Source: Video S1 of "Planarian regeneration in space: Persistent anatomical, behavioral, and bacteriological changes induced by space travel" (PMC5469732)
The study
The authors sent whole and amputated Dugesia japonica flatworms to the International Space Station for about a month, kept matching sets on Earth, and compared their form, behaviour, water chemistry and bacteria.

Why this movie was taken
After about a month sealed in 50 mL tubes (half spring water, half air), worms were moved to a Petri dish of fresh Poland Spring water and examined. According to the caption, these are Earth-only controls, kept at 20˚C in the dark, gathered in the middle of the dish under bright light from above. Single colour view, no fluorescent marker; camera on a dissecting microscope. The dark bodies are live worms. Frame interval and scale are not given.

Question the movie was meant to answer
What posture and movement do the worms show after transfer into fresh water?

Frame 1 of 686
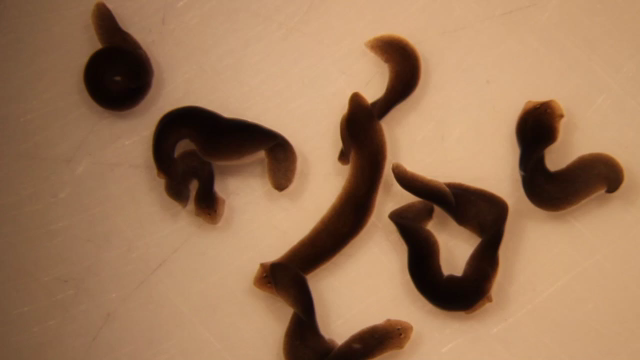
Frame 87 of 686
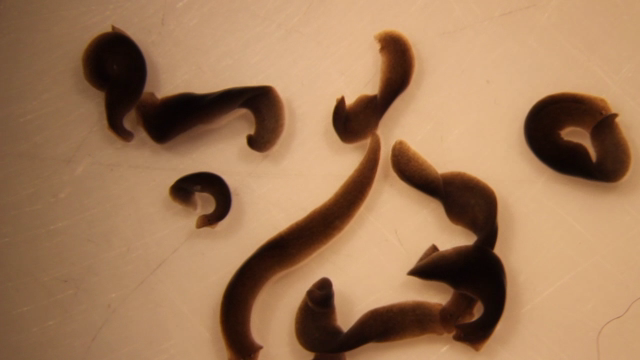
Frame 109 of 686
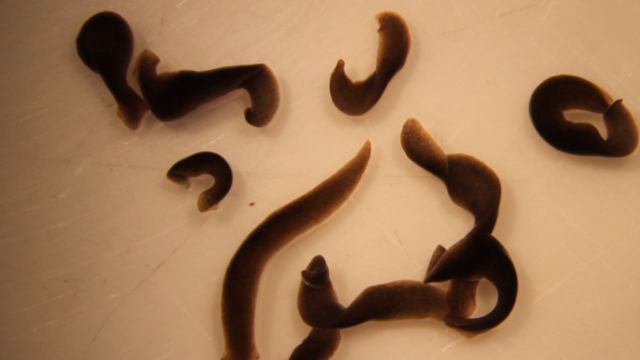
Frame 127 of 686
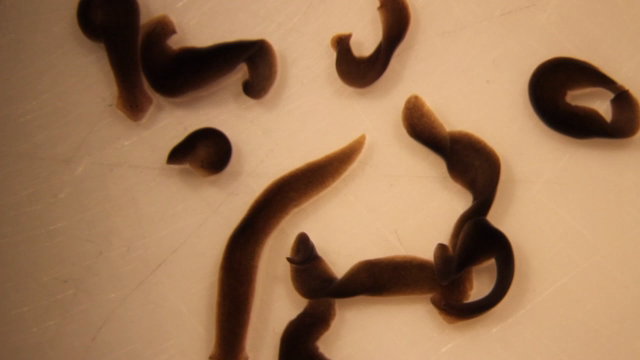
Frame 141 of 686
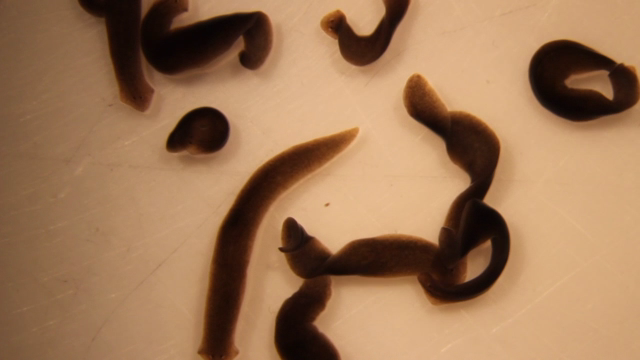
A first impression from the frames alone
Captioned Earth controls are themselves mostly coiled, folded or spiral. Only one worm glides at the start and one more joins it. The others stay curled or twisted through the last frame. Undisturbed planarians normally glide flat (established knowledge), so these controls are not at a normal baseline. If the caption is right, sealing for a month, transfer, handling or bright light is enough to cause strong curling without spaceflight. Any difference from space-exposed worms would then be one of degree or recovery rate.

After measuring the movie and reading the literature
Earth control flatworms also coil and twist
In the one film meant to show normal Earth-bound flatworms, about eight of ten are coiled or corkscrewed rather than gliding flat, although they move more than the space worms; why they do this is untested.

What cannot be tested comes first: there is one Earth-control movie, no film before transfer, and no unsealed worms handled alike. The cause of what follows is therefore inference.

A planarian left alone glides flat (established knowledge). The Earth-control movie is captioned as showing worms that immediately extend and spread like normal animals. Most do not. One of eight or nine visible worms lies flat at frame 1; at frame 371 eight of ten are ringed, hooked or corkscrewed; at frame 685 at least seven of nine still are. Two coils open, but one small worm uncurls and balls up again, one ring tightens, and two tails stay twisted for most of the clip. These are unblinded counts by eye in one dish, uncertain by about one worm. The first reader's observation stands.

A file swap is unlikely. Figure 3C, labelled space, shows the arrangement seen late in Video S2. About ten worms in S1 and at least twelve in S2 fit the reported ten and thirteen, though one space tube also ended at ten.

The interpretation is partly right: strong curling does not need spaceflight, if the captions are correct. 'Only a difference of degree' goes too far. At least five of eight curled control worms show open, eyed heads, while I recognise none among twelve space worms at frame 561, which are crescents. Shape change over 24 file frames is 0.207 in S1 against 0.122 in early S2 and 0.089 over all S2, assuming equal frame rates. Against a clean contrast, S2 begins near S1's level, its first frame has some twisted worms, and S1 also slows.

The likeliest reading is an active reaction to gathering, fresh water and light. Figure 3A, from the same labelled group at an unknown time, shows mostly extended worms with one C-curled and one hooked. That the clip ends without clear recovery counts against it.

A rival deserves a check. The ten-worm Earth colony, probably the one filmed, died within two months for an unknown reason: one of five Earth whole-worm colonies, against none of five from space. The nearest paper I opened scores corkscrew and C-shapes as abnormal in chemically exposed worms of this species. But the time and cause of death are unknown, and heads look healthy.

In the passages I read, neither the paper nor the later exchange scores curling in controls. What is new is a caution about one control group, not a new behaviour.

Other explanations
1) Poor health after crowded sealing (about 25%). FOR: the Earth-10 colony later died, 1 of 5 whole-worm Earth colonies, against 0 of 5 space colonies; Earth pharynx pieces died too; corkscrew and C-shapes count as abnormal in chemically exposed D. japonica. AGAINST: date and cause of death unknown; tube identity inferred; heads look healthy; the death may be a later accident.
2) Milder form of S2's 'water shock' (about 15%). FOR: both follow transfer; early S2 overlaps S1 in motion and has some twisting. AGAINST: late S2 posture is crescents, with slower change.
3) File swap (about 3%). AGAINST: Fig 3C matches S2; counts fit.
4) Drift or still-selection artefact (about 2%). AGAINST: curling persists across the clip and motion holds after registration.
Sealing and plain handling cannot be told apart with these movies, so the split among readings is judgement.

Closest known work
Nearest: PMC10332155 (opened, passages): D. japonica exposed to a glyphosate product show corkscrew, C-shape and contraction; 78% of regenerating worms on day 7 had abnormal shapes. Same species and similar shapes; differs in chemical exposure and regenerating worms. What is left: a count of such shapes in the sealed, transferred Earth controls of this study.
PMC5469732 (opened): source; calls the controls normal.
PMC5743782 (opened, passages): critique about double heads; water shock not in passages returned.
PMC5743785 (opened, passages): authors' reply, defends controls; no curling in passages returned.
PMC6031348 (opened, passages): other planarians contort under heat; different species and stress.
PMC4182696 (opened, one passage): altered gravity; no curling found.
PMC13061384 (opened): no match for body-shape terms.
PMC6894859 (abstract only): scrunching, a different gait.

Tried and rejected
File swap (unlikely: Fig 3C matches S2 and counts fit). Dish drift: first registration locked at zero and was discarded; the second ran for S1 only; the third gave both. Duplicate frames: none. Region counts and solidity did not separate the movies because touching worms merge, so posture rests on counts by eye. 'Only a matter of degree': not supported for late S2, uncertain for its start. Literature searches on righting, handling and husbandry gave nothing direct.

